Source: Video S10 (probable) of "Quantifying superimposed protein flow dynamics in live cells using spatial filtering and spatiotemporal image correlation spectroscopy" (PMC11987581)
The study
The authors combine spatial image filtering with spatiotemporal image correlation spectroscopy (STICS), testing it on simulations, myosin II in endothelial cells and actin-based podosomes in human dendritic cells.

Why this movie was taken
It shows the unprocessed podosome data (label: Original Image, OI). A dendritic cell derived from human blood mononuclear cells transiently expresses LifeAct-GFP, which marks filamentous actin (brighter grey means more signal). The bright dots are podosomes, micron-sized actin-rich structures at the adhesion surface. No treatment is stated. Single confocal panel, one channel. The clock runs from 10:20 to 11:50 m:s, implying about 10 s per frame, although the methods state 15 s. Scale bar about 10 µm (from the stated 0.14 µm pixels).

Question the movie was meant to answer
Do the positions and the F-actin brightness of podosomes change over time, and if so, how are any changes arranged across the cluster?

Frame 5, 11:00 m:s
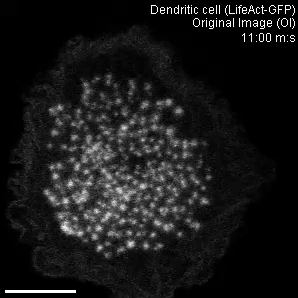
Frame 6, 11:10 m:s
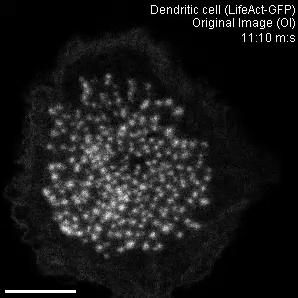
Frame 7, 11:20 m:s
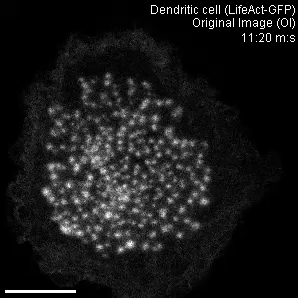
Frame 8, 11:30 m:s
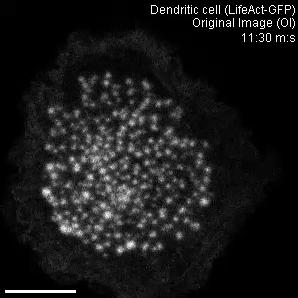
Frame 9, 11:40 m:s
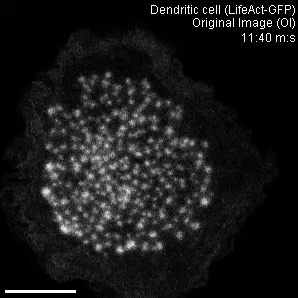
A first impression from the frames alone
Podosome actin shifts from the cluster interior to its margin. Seen: marginal podosomes brighten interval after interval from 11:10 (one on the far flank from 11:00), while inner cores toward the far flank and the former ring-like clump dim. The notes measured about a quarter gain in the outer 1.5 µm and over a third loss on the inner far side. Cores move only a few tenths of a micron, so actin changes in place rather than cores migrating outward. Known: coupled oscillations over about 3 µm are reported in dendritic cells, and outward waves have been described. Inference: this could be part of a slow radial wave, a lasting strengthening of adhesion at the edge, or the edge membrane settling closer to the substrate. The whole cluster rim changing in the same direction is a longer-range pattern than the 3 µm coupling alone predicts.

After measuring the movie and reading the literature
Podosome rim brightens during a known actin wave
In one dendritic cell, over about two minutes, actin feet at the edge of the cluster got brighter while some inside got dimmer; the paper already shows this as a travelling actin wave on one flank, and a longer movie of the same cell shows the brightening only partly fading afterwards.

Podosomes are small actin-rich feet that dendritic cells press against a surface. All of this is one cell and one event. Tests that would settle the cause (a z-stack or membrane marker, inhibitors, more cells) are not available here.

Two results limit the finding. First, if the cluster outline is redrawn each frame, the gain in the outermost band almost vanishes (1.03), and apparent repeats elsewhere in the parent movie shrink to 0.98-1.06. Part of the effect is therefore podosomes appearing at a moving edge. Second, the brightening only partly reverses afterwards.

The observation itself holds. With a fixed outline, the outer 1.5 µm brightened by 34%, with 7 of 8 sectors clearly up and the left and right flanks strongest, while the right interior lost about a quarter and the cluster mean stayed steady. Individually followed podosomes agree: rim cores gained 1.23-fold without shifting, and over parent frames 66-75, 22 of 30 rim cores rose while only 9 of 32 deeper cores did.

Movie s015 is the unannotated 100-frame parent; the short movie is its frames 63-72. The rim had dimmed from a crest near frame 53, so the short movie starts at a trough. After its peak at 74-75 the rim lost about 40% of the gain and never returned to the trough; tracked rim cores fell only 4%. So this was partly a fluctuation, and some lasting strengthening at the edge remains possible. Simple tilt is unlikely because opposite flanks rise together while the signal outside falls slightly.

A wave is the best reading, not a proven one. Crests pass from 3.5 µm deep at frame 67 to 1.5 µm at frame 74, and outward direction is modestly favoured (p 0.04, 9 of 12 sectors), but deeper bands peak together, one speed does not fit, and the first half of the movie shows no outward bias. Rim and interior vary oppositely with fixed outlines but hardly so with redrawn ones. Only neighbouring rim sectors correlate.

The source paper chose this interval for its visible actin wave: Fig. 5D,E,J plots interior loss and right-edge gain, Fig. 5N shows vectors on several edges, and Fig. 1D,E shows one podosome dimming as another brightens. Outward waves in dendritic-cell clusters, and a mechanism where outer podosomes grow as inner ones shrink, are published (PMC5062568; PMC10202956).

Conclusion: real, largely shown by the source, best read as known collective podosome dynamics. The incomplete return at the rim is the only loose end, from a single cell.

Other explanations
1. Lasting strengthening at the edge, about 20%, possibly on top of a wave. For: partial reversal only; rim/interior ratio climbs from about 0.45-0.56 early to about 0.7-0.9 late. Against: about 40% of the fixed-mask gain is lost within 8 frames, and the rim had already fallen from a comparable local crest (about 48 to 38) before this event. My first draft called this rejected; it is not. Bleaching and mask choice also affect the slow trend.

2. Advance and retreat of the cluster edge (podosomes appearing or vanishing there), about 10% as main cause but a real contributor. For: per-frame masking nearly removes the recurrent rises; edge counts rise. Against: linked cores brighten without shifting.

3. Membrane settling, tilt or focus, about 5%. Against: opposite flanks rise together; signal 1-4 µm outside the cluster falls, 15.9 to 14.6; total steady. Needs z-stacks or a marker, which do not exist here.

4. Whole-rim synchrony beyond local coupling: not established. Sector r 0.26 at 30 degrees, 0.15 at 60, about 0.09 at 90-120, about 0 at 150-180; rim mean still exceeds shuffled sectors (p 0.004), but neighbour coupling alone could give this.

5. Bleaching, scaling or splice: a global scale cannot raise the rim and lower the interior.

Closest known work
Nearest: PMC11987581 (opened; source): same cell, same event on the right flank, called an actin wave. Left as new: averages by depth from the edge, both flanks and broad end included.

PMC10202956 (opened, passages): radial waves centre to outside in DC clusters, modelled and shown in LifeAct-RFP cells (its Fig. 3C); inner podosome falls while outer one rises; average periods 5-8 min; length scale about 3 µm. Same cell type, in-place change and direction. Differs: other cells; no rim statistic in the passages read.

PMC5062568 (opened, passages): travelling actin, vinculin and talin waves in DC clusters; radiating outward actin waves during cluster formation after nocodazole washout. Differs: here an established, untreated cluster.

Other hits (titles and openings only) offered nothing closer.

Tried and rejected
- Robust recurrence: fixed mask 4 of 4 rises, but per-frame mask 0.98-1.06 and tracked cores 1 of 2; claim narrowed.
- Strong rim-interior antiphase: r -0.2 with the per-frame mask; claim dropped as general.
- Lasting strengthening: not rejected; reversal is partial, about 40%, tracked cores 0.96x.
- Podosomes moving outward: 0.05 µm median shift.
- Simple tilt, bleaching, display scaling: opposed by checks.
- Clean constant-speed front: fit failed, r 0.18.
- Outward travel throughout: index 0.04 in frames 4-58.
- Whole-rim synchrony: only near sectors correlate.
Could not be run: z-stack or membrane marker, myosin or Arp2/3 inhibition, further cells.

